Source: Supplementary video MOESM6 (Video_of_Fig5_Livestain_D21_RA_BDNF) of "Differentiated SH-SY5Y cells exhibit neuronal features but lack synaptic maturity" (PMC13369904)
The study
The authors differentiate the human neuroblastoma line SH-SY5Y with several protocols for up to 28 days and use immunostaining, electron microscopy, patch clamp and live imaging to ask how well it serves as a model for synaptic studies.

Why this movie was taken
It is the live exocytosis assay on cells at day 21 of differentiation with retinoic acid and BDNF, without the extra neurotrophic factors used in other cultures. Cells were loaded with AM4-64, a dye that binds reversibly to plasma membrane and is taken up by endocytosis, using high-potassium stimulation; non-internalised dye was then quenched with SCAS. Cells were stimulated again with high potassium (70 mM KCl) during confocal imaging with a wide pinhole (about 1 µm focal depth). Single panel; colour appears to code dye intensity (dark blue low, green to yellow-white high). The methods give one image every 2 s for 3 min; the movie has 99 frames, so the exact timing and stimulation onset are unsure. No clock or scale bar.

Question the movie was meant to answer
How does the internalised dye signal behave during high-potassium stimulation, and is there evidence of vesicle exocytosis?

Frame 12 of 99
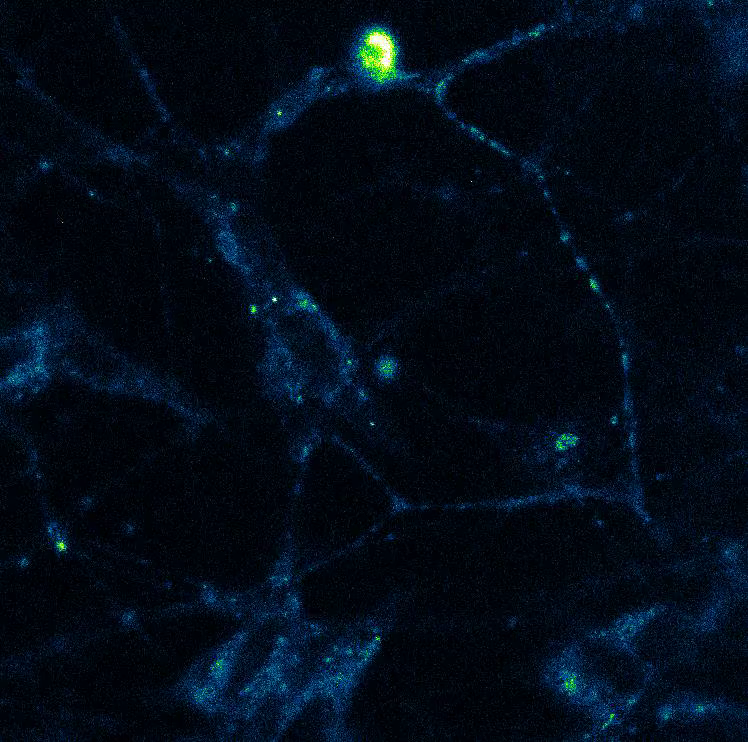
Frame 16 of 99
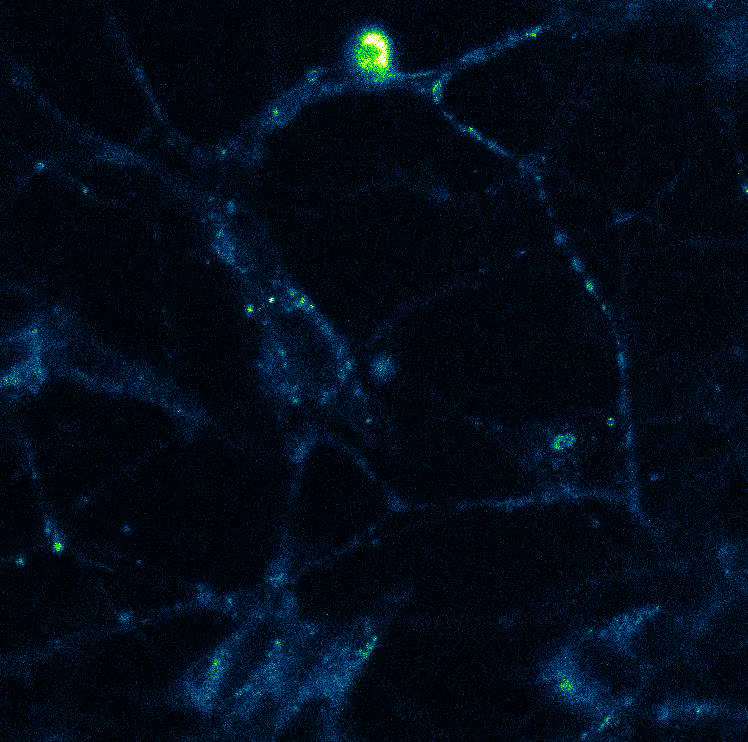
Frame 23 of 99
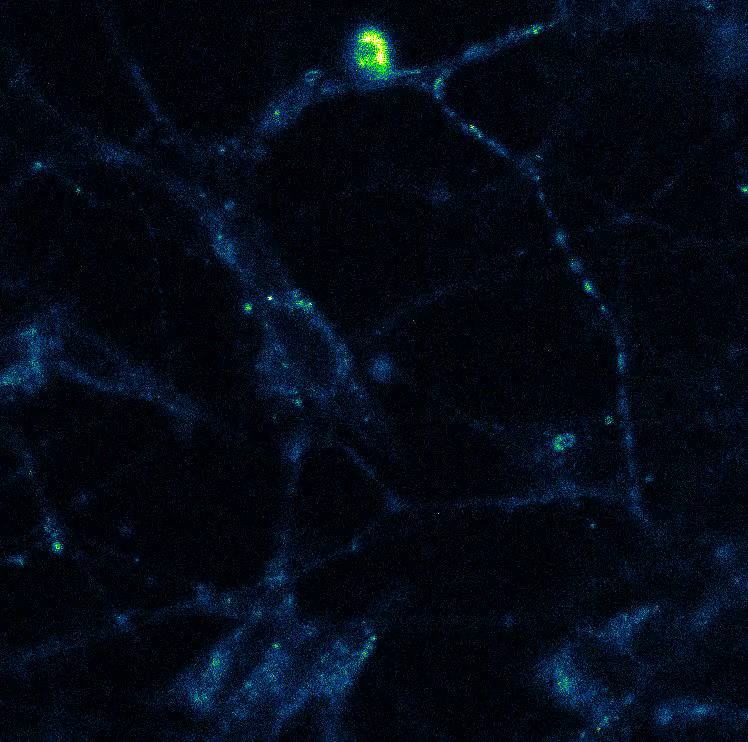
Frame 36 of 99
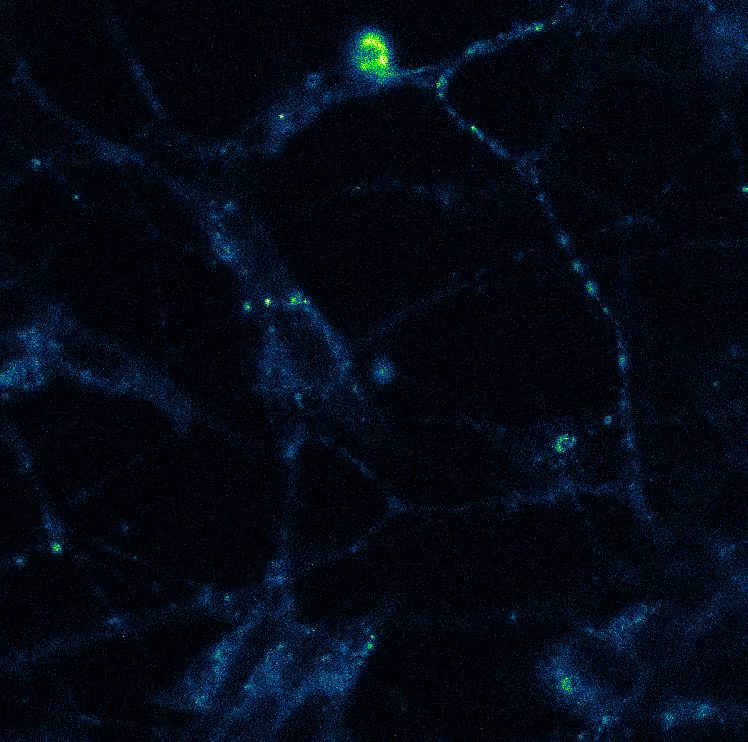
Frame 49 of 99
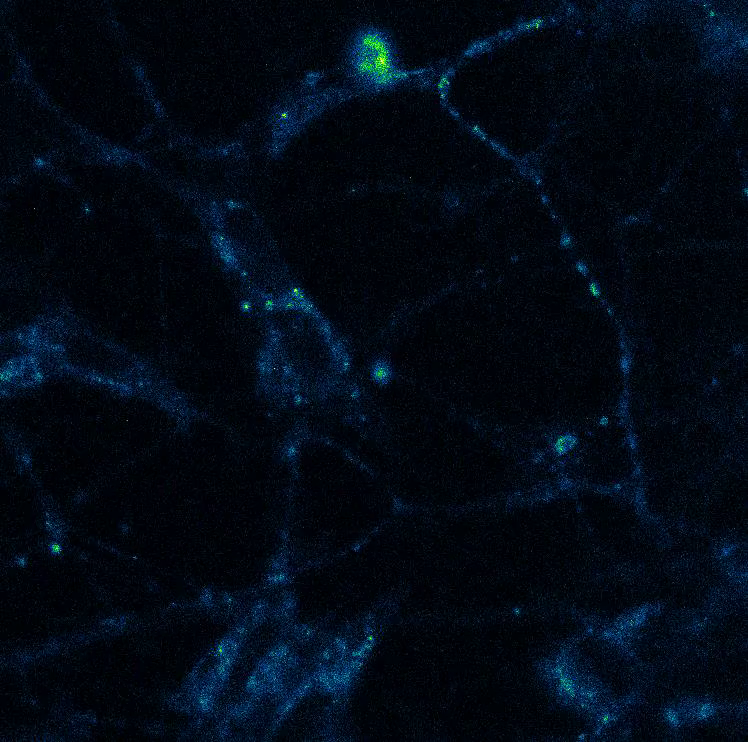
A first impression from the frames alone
Bead-like varicosities keep their AM4-64 after the bath changes. Seen: the medium darkens lastingly at frame 12. The beads stay labelled and in register to frame 99, and their dips at frames 10-11, about 59-66 and 87-88 all reverse. Known: releasable vesicles that fuse lose FM-type dye for good. Inference: these presynaptic-looking beads may hold mostly non-releasable endosomal or lysosomal membrane. The alternatives are that potassium did not arrive, calcium entry was too small, or a small releasable fraction is hidden by retained dye. This bears most directly on the movie's question.

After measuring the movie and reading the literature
Dye-filled neurite beads mostly do not empty
In one movie, 16 of 20 dye-labelled spots along one long process of a neuron-like cell kept at least four fifths of their brightness through the high-potassium recording, as the paper already reports for its labelled vesicles; what holds the dye there was not tested.

Two things cannot be tested here. No movie lacks stimulation or calcium, or shows a positive release, so I cannot prove that potassium depolarised these cells. No organelle marker was imaged, so the compartment holding the dye is unknown.

A working terminal loaded with FM-type dye loses it when potassium makes its vesicles fuse; cultured hippocampal synapses do so with a time constant of about 15 s. I asked whether the beads on one long SH-SY5Y neurite do the same. Choosing spots on frames 1-9, before the background change, gave 20 spots. Sixteen ended at or above about 0.8 of their starting signal, none lost half, and the median was 0.90. Only one of 20 was below 0.8 at frames 12-20, and it recovered. Four of 20 did fall, to 0.57, 0.64, 0.75 and 0.79; three of these lie at the branch point, where focus or shape may have changed, but real loss is not excluded. Seven bright beads chosen on later frames kept 1.06 on average, a selection that favours retention. A 20% loss imposed on single beads was found; 10% was marginal.

The dimmings at frames 10-11 and 87-88 are real and reverse; the one at 59-66 is mainly a single bead. Focus is the likeliest cause, as sharpness falls at those frames. The dips also shrink in wider apertures, but simulated loss from bead cores did nearly the same as simulated blur, so that test does not decide. The background drops at frame 12 inside a decline from frame 1 to about 30 and partly recovers late; it suggests a fluid change, no more.

Three other movies behave alike: median puncta signal 0.81-0.85 at the end, no general step. Against retention, 6-13% of their puncta, and 17% of 87 in this movie, more than halved. Bleaching, drift and slow loss cannot be separated.

The best-supported reading is that most dye lies in membrane that is not quickly releasable. Long dye incubation favours that, and the paper describes varicosities without organised vesicle pools. Weak depolarisation and a small hidden releasable fraction remain open.

The paper already says this: puncta stayed fluorescent, apparent losses were movement out of plane, swift exocytosis was absent, and the dye labels endosomes and lysosomes. Fig. 5 shows this neurite beaded before and after stimulation. Supplementary figures S12 and S19-22 could not be opened. What is added is a count with a detection limit, for one neurite.

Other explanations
(1) Potassium did not reach or depolarise this field, or calcium entry was too small: about 0.25. For: no marked onset or positive control; only single action potentials in patch clamp. Against: background changes at frames 10-12 suggest fluid exchange. (2) A small releasable fraction hidden by retained dye: about 0.3, compatible with the best explanation. For: 4 of 20 spots below 0.8; a 10% loss is near the limit. Against: three of the four losers cluster at the branch point, where a local focus or shape change is likely, and only 1 of 20 was below 0.8 at frames 12-20. (3) Release finished before frame 1: about 0.05; Fig. 5 shows the neurite beaded in both z-projections, judged by eye. (4) Reversible dips as release and refilling: about 0.05; the core-loss simulation means shape alone cannot exclude it, but recovery within one to a few frames while bath signal is falling makes it unlikely. (5) Saturation or repeated frames: below 0.03; all consecutive frames differ and imposed loss is recovered. (6) Slow fall of puncta in all four movies: bleaching, drift and slow loss cannot be separated.

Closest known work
PMC13369904 (source, opened): same field, same conclusion and same explanation; what is left is a per-spot count with a detection limit. PMC4824837 (opened, passages): SH-SY5Y with RA, BDNF and other agents, AM1-43 loading in 80 mM K, SCAS wash, fixed and puncta counted as vesicle recycling; no destaining described in the passages read. PMC3824072 (opened, passages): hippocampal synapses destain under 30-60 mM K, control time constant 15.4 +/- 8.9 s; the contrast case. PMC11719459 (opened, passages): FM4-64 at neuromuscular junctions labels vesicles and bulk endosomes. PMC11534981 (opened): searched words not matched. PMC11087054 (not opened, search abstract only): slow reserve pools.

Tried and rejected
Lasting loss shared by all beads after frame 12: not found. A group dip at 59-66: not found. A general step loss at frames 13-20 in the other movies: not found. My earlier claim that wider apertures prove defocus: withdrawn, because a simulated core-only loss gives a similar pattern; a uniform background rise alone does not cause the dips (1.00 at all radii). My earlier seven beads were picked on later frames; the 20-spot early selection replaces them as the main count and is less favourable (median 0.90). Frame 12 as proven potassium onset: not accepted. A whole-image puncta fall of 15-19% as release: not accepted, since drift, bleaching and selection are mixed in.

